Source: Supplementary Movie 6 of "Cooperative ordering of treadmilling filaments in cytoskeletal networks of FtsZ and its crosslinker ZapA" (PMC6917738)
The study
The authors rebuild part of the bacterial division machinery outside cells. Purified FtsZ (a tubulin homologue that forms filaments), its membrane anchor FtsA, and ZapA (a protein that binds FtsZ) are placed on a supported lipid bilayer with ATP and GTP and imaged by TIRF microscopy, which lights up only what is close to the membrane. They test how ZapA affects FtsZ filaments.

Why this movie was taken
It images both proteins at once on the same membrane area. No cells are present. Left panel: FtsZ labelled with Alexa488 (cyan). Middle: ZapA labelled with Cy5 (magenta). Right: the two channels overlaid. FtsA is not labelled. The ZapA concentration for this movie is not given. The printed clock runs from 0.00 to 4.47 min over 150 frames, which works out at about 1.8 s per frame if the clock is in decimal minutes. Scale bar 10 µm.

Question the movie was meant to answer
Where is ZapA relative to FtsZ on the membrane, and how do the appearance and behaviour of the two signals compare over time?

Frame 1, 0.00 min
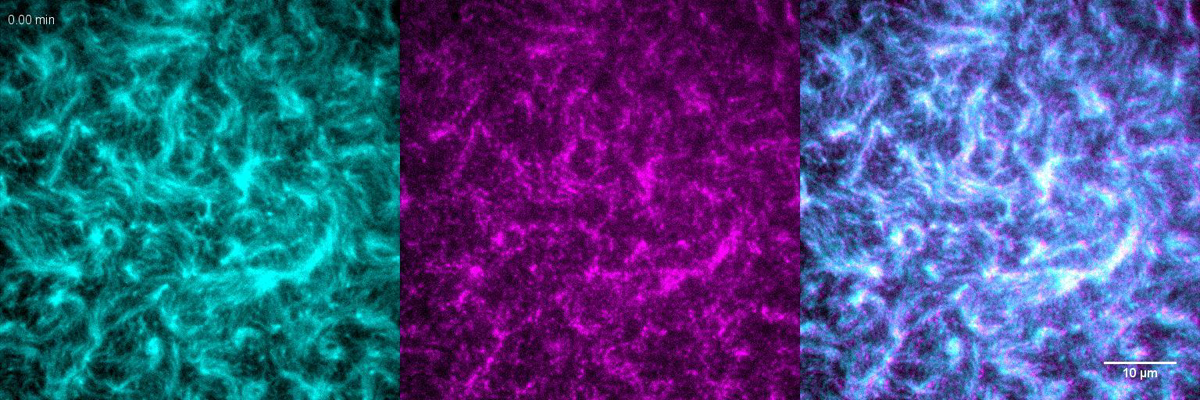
FtsZ has already assembled on the bilayer into a dense network of curved, interwoven bundles, and ZapA is bound along much of it. FtsZ polymerises head to tail with GTP. FtsA, unlabelled here, binds ATP and holds the filaments to the lipid through its amphipathic helix. In other work, GTP hydrolysis makes these filaments treadmill, gaining subunits at one end and losing them at the other, so a pattern can move although the subunits within it stay put. ZapA is known to form tetramers that can bridge neighbouring FtsZ filaments. The movie asks whether ZapA follows FtsZ in space and time, and whether it binds stably or exchanges as filaments turn over.

FtsZ forms swirls, a long, thick arc and small rings, the clearest about 4 µm across, as expected of intrinsically curved, probably chiral filaments on a flat membrane. ZapA marks the same arc, straight bundles and ring, so it is probably recruited by FtsZ rather than by lipid. Its signal is grainier, with scattered spots between bundles, which may reflect sparse binding, fewer labelled molecules or nonspecific adsorption. The two channels are offset by up to about 1 µm, so the fringes along bundles in the overlay do not show ZapA at their edges. Overlap at this resolution cannot prove crosslinking, and one frame cannot show treadmilling.

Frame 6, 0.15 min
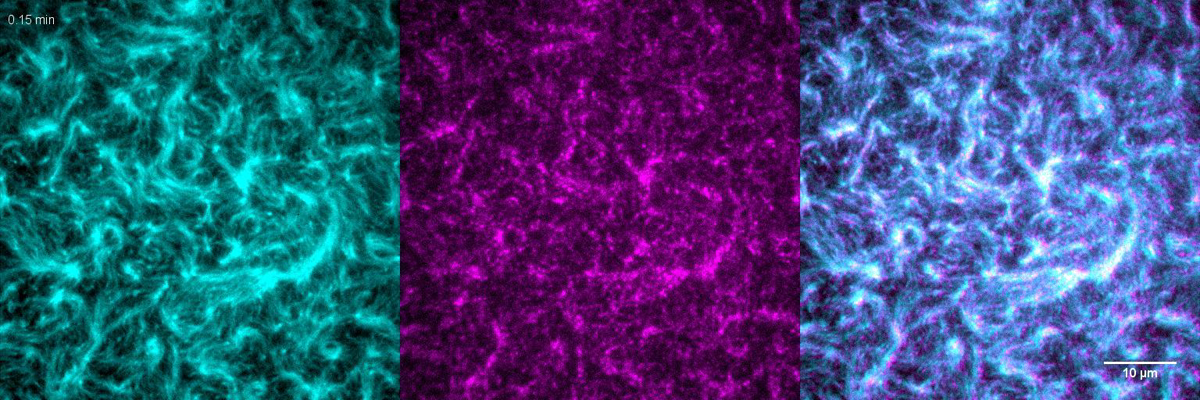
The FtsZ network holds its architecture over these 9 s: the thick arc, the branched bundle junction above it and the small ring all persist, with only slight rearrangement of the finer strands. This does not argue against treadmilling. In a similar reconstitution without ZapA, FtsZ treadmills at about 40 nm/s (PMC10709145), so a filament end would advance only a few hundred nanometres here, and overlapping filaments in a bundle would hide much of that. Both proteins look crisper from about 0.1 min because the focus improves, not because bundles tighten.

ZapA keeps marking the arc, the junction and the small ring, which strengthens the case that FtsZ sets where it binds. Its bright patches change from one frame to the next, but most of that flicker is independent noise in a weak signal: once several frames are combined, the same ZapA pattern remains. Individual ZapA molecules may still come and go, since binding and loss in balance would leave this pattern unchanged. The flicker therefore says nothing about how fast ZapA exchanges.

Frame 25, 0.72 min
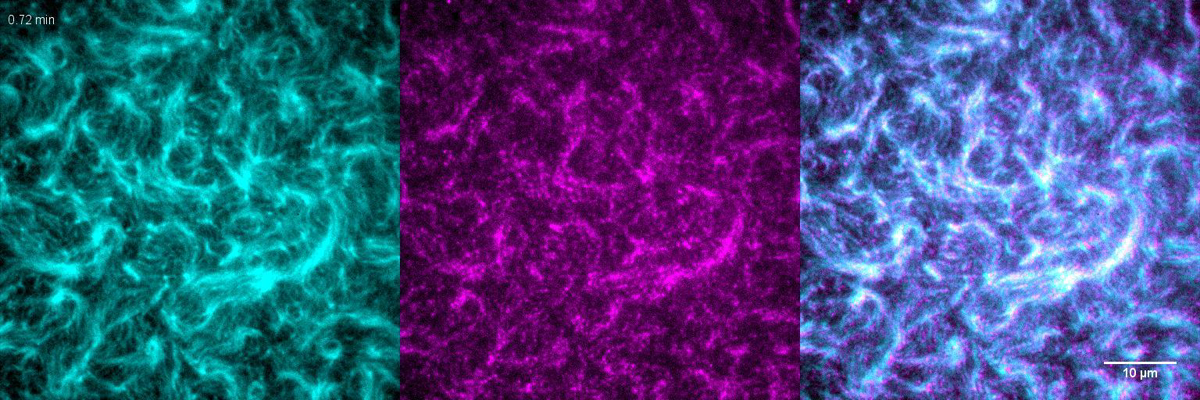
FtsZ is now remodelling its finer bundles while the largest ones hold their course, and directed movement becomes measurable. Over these 34 s, local gains in FtsZ reappear progressively farther away, advancing at about 75 nm/s. That steady rate fits treadmilling filament ends better than random rearrangement. It would carry an end some 2.5 µm in this interval, enough to reroute a small ring, although single filaments cannot be resolved and some sliding may contribute.

The thick arc and the branched junction stay in place. The small ring to the left of the arc loses its closed outline and becomes part of a curved, hooked bundle. Meanwhile, at the left end of the arc's lower limb, FtsZ strands round up into a loop nearly 6 µm across, whose wall is clear by about 0.5 to 0.7 min.

ZapA follows both behaviours: it stays on the arc and junction, opens with the left-hand ring and comes to line the new loop. Its gains and losses occur where FtsZ gains and loses, so it is recruited by the filaments rather than fixed to lipid.

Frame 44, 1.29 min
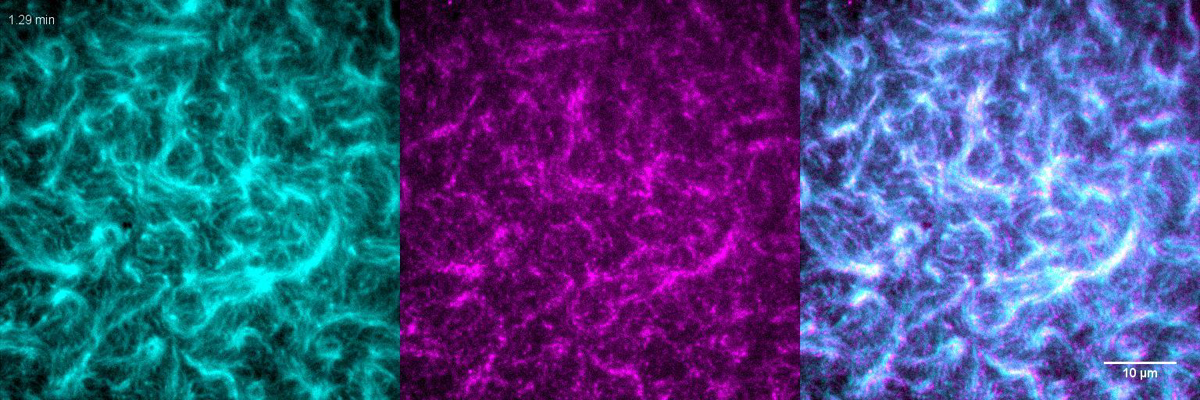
FtsZ keeps rebuilding its curved bundles within a stable network. Over these 34 s, the rounded loop at the left end of the arc's lower limb keeps its outline, and the ring above the arc, about 6 µm across, becomes more teardrop-shaped. Local gains in FtsZ still advance at nearly 80 nm/s, so a front could cover about 2.7 µm, only a fraction of either circumference. These large loops are therefore probably kept and reshaped by many curved filaments growing, shrinking and realigning together. The arc stays in place and keeps its width and density.

Beside the hooked bundle left of the arc, a gap almost empty of FtsZ becomes darker. It may be a defect in the bilayer or a local lack of FtsA, and ZapA does not accumulate there.

ZapA outlines the loop and the teardrop ring and traces the arc, with no delay behind FtsZ that can be resolved. Its patches still fluctuate along bundles that persist, mostly from noise, so exchange cannot be read from them. Focus is softening in both channels, which blurs fine strands.

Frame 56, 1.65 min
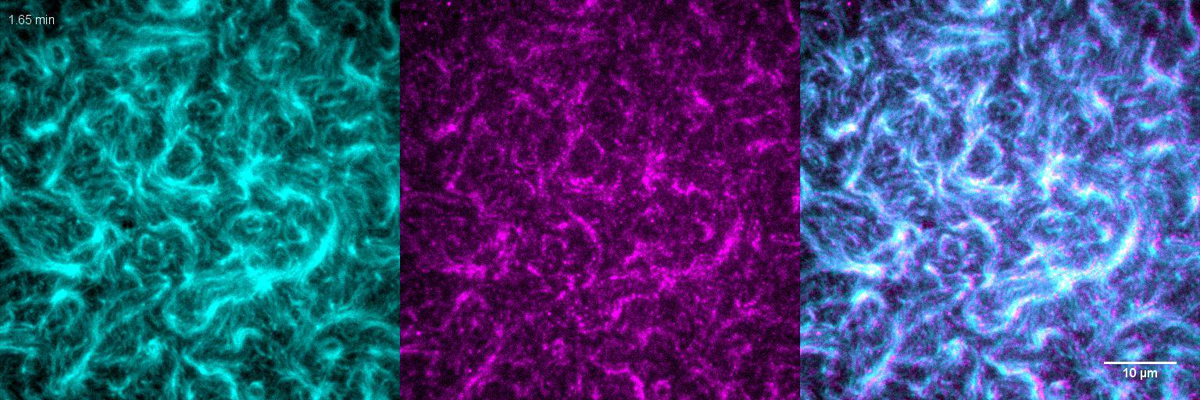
FtsZ curved bundles are turning over without the network dispersing. At the left end of the arc's lower limb, the wall of the rounded loop nearest the arc thickens and draws out into a bundle that runs back toward the arc, so the loop is turning into a hairpin rather than disappearing. To the left of the arc a whorl with a smaller ring inside it, a little over 3 µm across, becomes clearer, while the teardrop ring keeps its shape. The arc persists. Filaments that keep growing, shrinking and realigning at their preferred curvature would reshape loops this way, with FtsZ fronts still travelling at roughly 80 nm/s.

ZapA follows these changes: it marks the thickening wall of the hairpin, lines the small ring inside the whorl, and its short patch beside the whorl becomes a longer curved strand over about 20 s. This fits ZapA binding to newly arranged FtsZ, or moving with it. Both channels sharpen together at the end of this interval, so the crisper, darker-backed ZapA pattern is a change of focus and not evidence that unbound ZapA has left.

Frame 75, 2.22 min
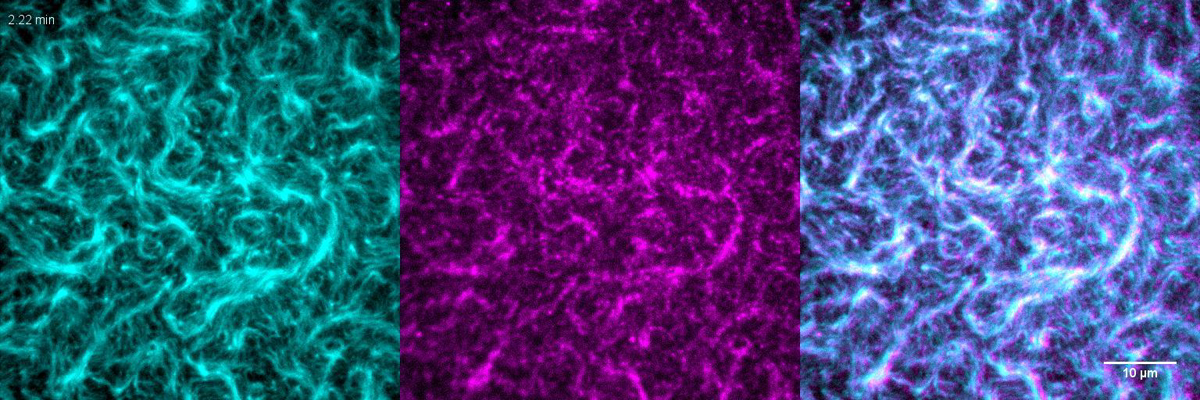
FtsZ settles into longer, clearly separated bundles while its small loops persist. The hairpin at the arc's lower limb gains a distinct inner space, and the bundle running from the branched junction comes to meet the arc's upper end, so the two form a nearly continuous curve. ZapA shows the same link, with a weaker stretch near the meeting point. The arc looks narrower than before, but most of that change comes with sharper focus early in the interval, so it does not show filaments packing closer.

To the left of the arc, the whorl keeps its inner ring, which shrinks and becomes irregular, and the teardrop ring thins along one side without dispersing. ZapA remains on these structures, though more faintly on the small ring.

FtsZ fronts still advance at about 75 nm/s. With turnover this fast, filaments arriving along existing tracks could build the link between junction and arc without any sudden joining event. ZapA crosslinking could help hold such bundles together, but FtsZ's own lateral attraction would look the same here.

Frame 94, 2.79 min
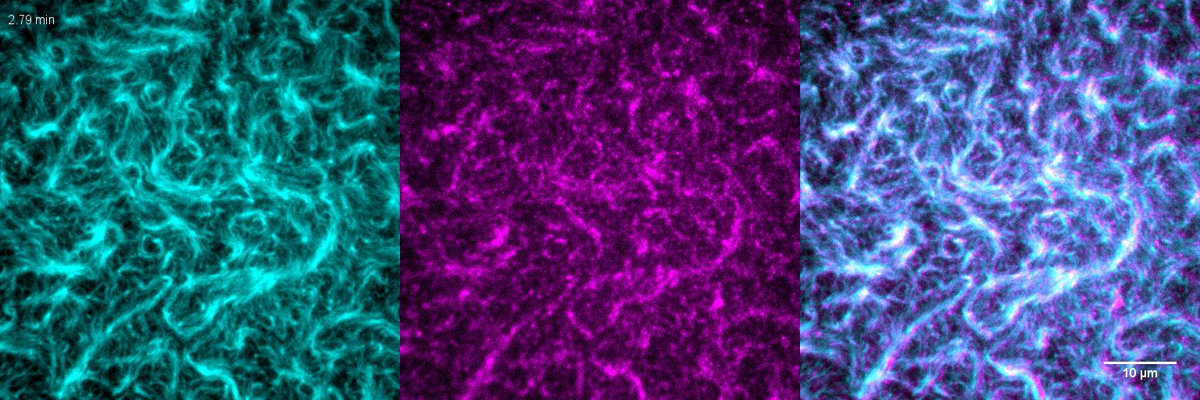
FtsZ is reorganising its bundles by drawing filaments together in some places and loosening them in others. The junction keeps its FtsZ but loses its compact, star-like form over these 34 s as its filaments open into a broader sweep toward the arc. A long, nearly straight bundle at the lower left becomes straighter and better defined without gaining FtsZ, so its filaments are probably aligning rather than accumulating. The ring inside the whorl sharpens again. Fronts of FtsZ travel along the straight bundle in both directions at about 80 nm/s, so it probably contains filaments of opposite polarity, or streams that alternate.

ZapA also draws out that straight bundle, lines the whorl's ring and forms a longer, thinner strand left of the arc where FtsZ has a matching one, so it continues to follow FtsZ's arrangement. Between junction and arc, ZapA weakens while FtsZ there falls only slightly.

One compact ZapA spot appears below the arc's lower side within a single frame at 2.40 min and then stays put at constant brightness without matching FtsZ. It is probably an aggregate that landed from solution. Not all ZapA signal therefore reports filament binding.

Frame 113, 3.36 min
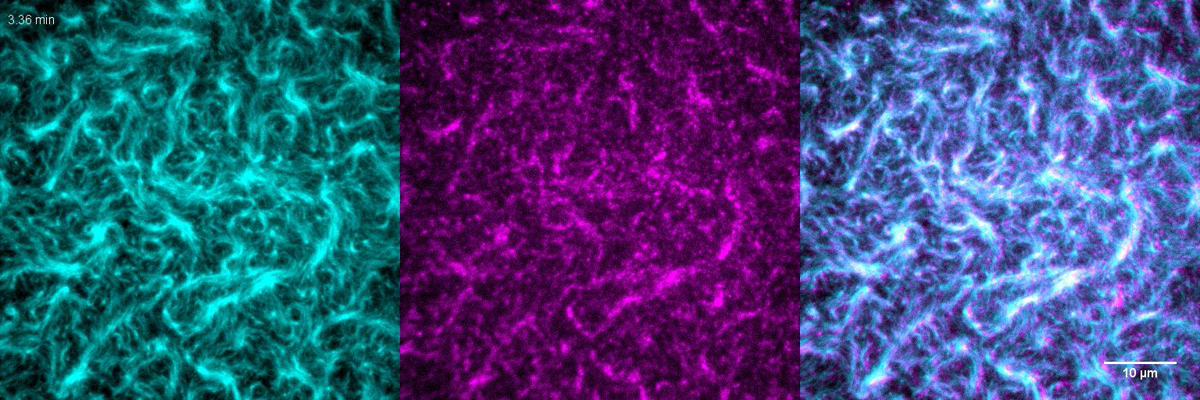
FtsZ is still exchanging order between neighbouring bundles. The hairpin at the arc's lower limb gains a little FtsZ in both sides, and its two sides become better separated near the rounded bend. Meanwhile, the straight bundle at the lower left, which had only recently sharpened, frays, and its lower stretch loses more than a third of its FtsZ. The short bundle left of the arc, on the whorl's edge, thickens by about a quarter. Continued turnover and lateral realignment, rather than network-wide growth or collapse, would explain these opposite local changes, with FtsZ fronts moving at about 75 nm/s throughout.

ZapA changes in step. It traces the hairpin and its bend, and along the straight bundle it falls by about a third in the lower stretch where FtsZ falls, but holds in the upper stretch where FtsZ nearly holds. In single frames its line there can seem to vanish, but that is noise in a weak signal. ZapA occupancy therefore appears to be set largely by how much FtsZ is present.

The FtsZ-free ZapA spot below the arc persists for nearly a minute, which strengthens the adsorbed-aggregate reading.

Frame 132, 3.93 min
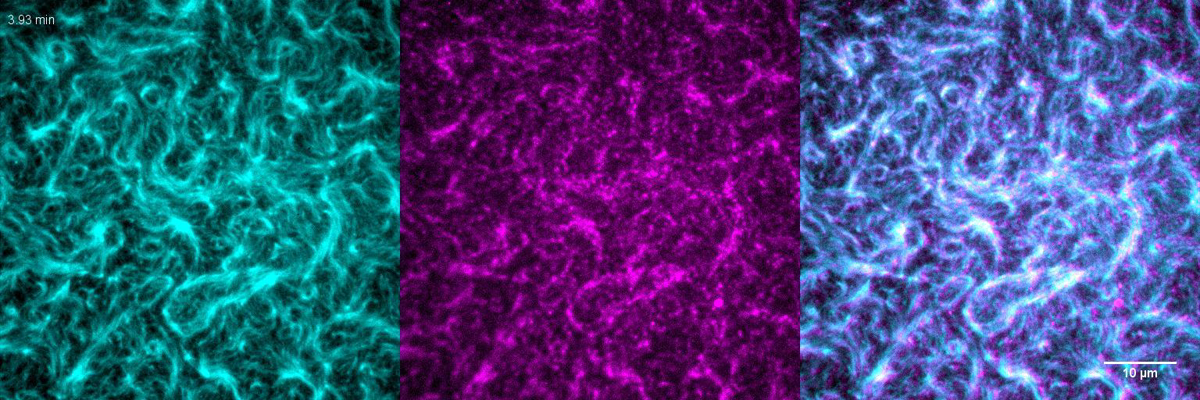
FtsZ widens the existing hairpin at the arc's lower limb. Over these 34 s, the space between its two roughly parallel sides extends from the rounded bend toward the arc, while both sides keep their FtsZ or nearly so. Filaments probably realign along the two curved paths while turning over, since pure growth would not need to open a gap. The junction above the arc, in contrast, starts to lose FtsZ. Near the lower end of the straight bundle, a very small ring, roughly 2 µm across, emerges from a diffuse patch. ZapA traces both sides of the hairpin and the bend, and dims at the junction with FtsZ.

ZapA also brightens by about 40% on the short, thick FtsZ bundle left of the arc, while FtsZ there rises only slightly after its earlier increase. This may mean that denser packing favours ZapA, as cooperative binding would predict, but the FtsZ signal may be near its display limit.

Along the lower-left straight bundle, FtsZ and ZapA both continue to weaken. FtsZ fronts still advance at a little over 70 nm/s. The FtsZ-free ZapA spot has now lasted about 1.5 min.

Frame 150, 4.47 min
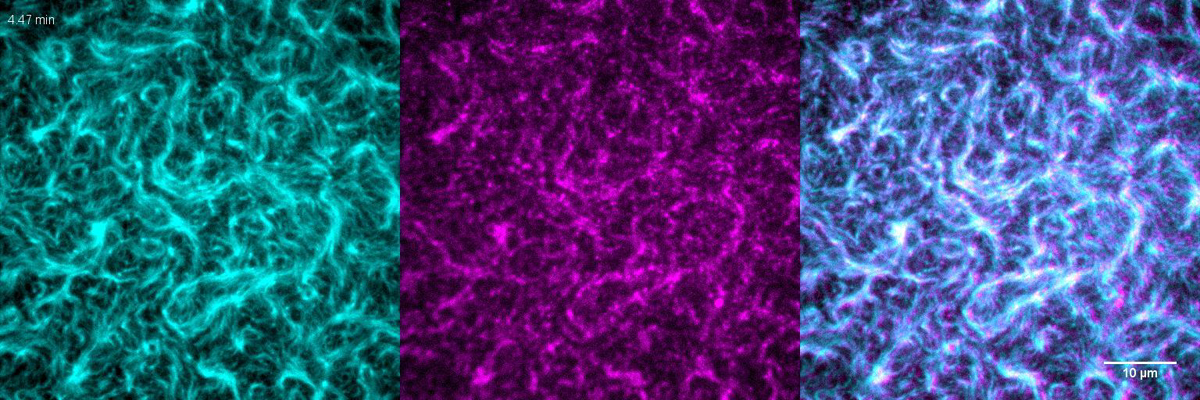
FtsZ is still passing filaments between neighbouring structures as the movie ends, within a network that neither grows nor collapses. The branched junction, dense for most of the movie, loses about a quarter of its FtsZ in these 32 s and spreads into a loose sweep toward the arc. The short, thick bundle left of the arc thins and draws out. Strands cross the hairpin, and the oval ring inside the whorl flattens. The small ring near the lower end of the straight bundle becomes sharply outlined and lasts to the end. Turnover with lateral realignment remains the likeliest cause, with fronts at a little over 70 nm/s.

ZapA stays bright on the short bundle until about 4.1 min, then dims as FtsZ thins there. It lines the small ring as that ring sharpens. The compact FtsZ knot farther left stays dense, as it has throughout, and ZapA stays on it with small fluctuations. These paired changes suggest that local FtsZ density largely sets ZapA binding.

The FtsZ-free ZapA spot has persisted for 2 min. Throughout, ZapA follows FtsZ with no resolvable lag, but its exchange rate and bundling effect remain unproven here.

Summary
FtsZ forms GTP-dependent filaments, which unlabelled FtsA tethers to the bilayer. ZapA tetramers can bridge them. Here a dense network of curved FtsZ bundles already exists at 0.00 min, with ZapA along many of them. The network neither grows nor collapses by 4.47 min, but it keeps rearranging. Local gains in FtsZ travel at a steady 75 to 80 nm/s throughout, and along the large bundles they travel both ways. This is the behaviour expected of treadmilling filaments, although single filaments are not resolved.

A ring about 4 µm across opens into a hooked bundle by 0.72 min. A loop at the arc's lower limb rounds up in the same interval, becomes a hairpin from about 1.65 min and widens by 3.93 min. A ring inside the whorl left of the arc lasts from about 1.5 min to nearly the end. The arc persists, and its apparent narrowing by 2.22 min is mostly a focus change. The branched junction opens by 2.79 min and loses much of its FtsZ after about 3.4 min. Lateral realignment together with turnover probably drives these changes.

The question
The movie answers this clearly for position and timing. ZapA lies along FtsZ bundles: after correcting a channel offset of up to 1 µm and combining about 20 frames, the fine patterns of the two proteins correlate at about 0.93. They also change together. Where FtsZ is gained or lost over half a minute, ZapA is too (correlation about 0.6), with no lag longer than one 1.8 s frame, and fronts of FtsZ change are followed by ZapA change along the same moving path. ZapA's grain and flicker are mostly noise. An FtsZ-free ZapA spot from 2.40 min is the clear exception.

The movie cannot show ZapA residence time or crosslinking. The paper's other movies help. Bleached ZapA recovers half its signal in about 1 s, so molecules exchange within a frame or so here while the bundle pattern lasts minutes. Without ZapA, FtsZ keeps small swirls that lose their pattern within about a minute; with 6 µM ZapA it coarsens into large, longer-lived bundles like these. Published accounts agree that ZapA binds transiently and straightens bundles without changing treadmilling speed (PMC12754632, PMC12216130).

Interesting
First, ZapA rises almost in proportion to FtsZ across the field, fine strands included once noise is averaged, although one thick bundle gained ZapA faster than FtsZ at about 3.4 to 3.9 min. Cooperative binding to neighbouring filaments, seen by atomic force microscopy (PMC12216130), might explain it. Confidence is low because labelling and display limits are unknown. A ZapA titration with unsaturated images and swapped dyes would test this.

Second, FtsZ fronts run both ways along the arc, the hairpin and the straight bundle. Bundles may mix antiparallel filaments, as in the ladder structure of FtsZ with ZapA (PMC12216130), or hold parallel streams side by side, as the parallel-alignment model would allow (PMC12754632). That both directions occur is fairly secure; their packing is a guess. Tracking filament ends in super-resolution would distinguish these.

Third, one ZapA spot lands within a single frame and stays for 2 min without matching FtsZ. It is probably an adsorbed aggregate, with good confidence. Imaging ZapA on bilayers without FtsZ, and after centrifugation, would test this.

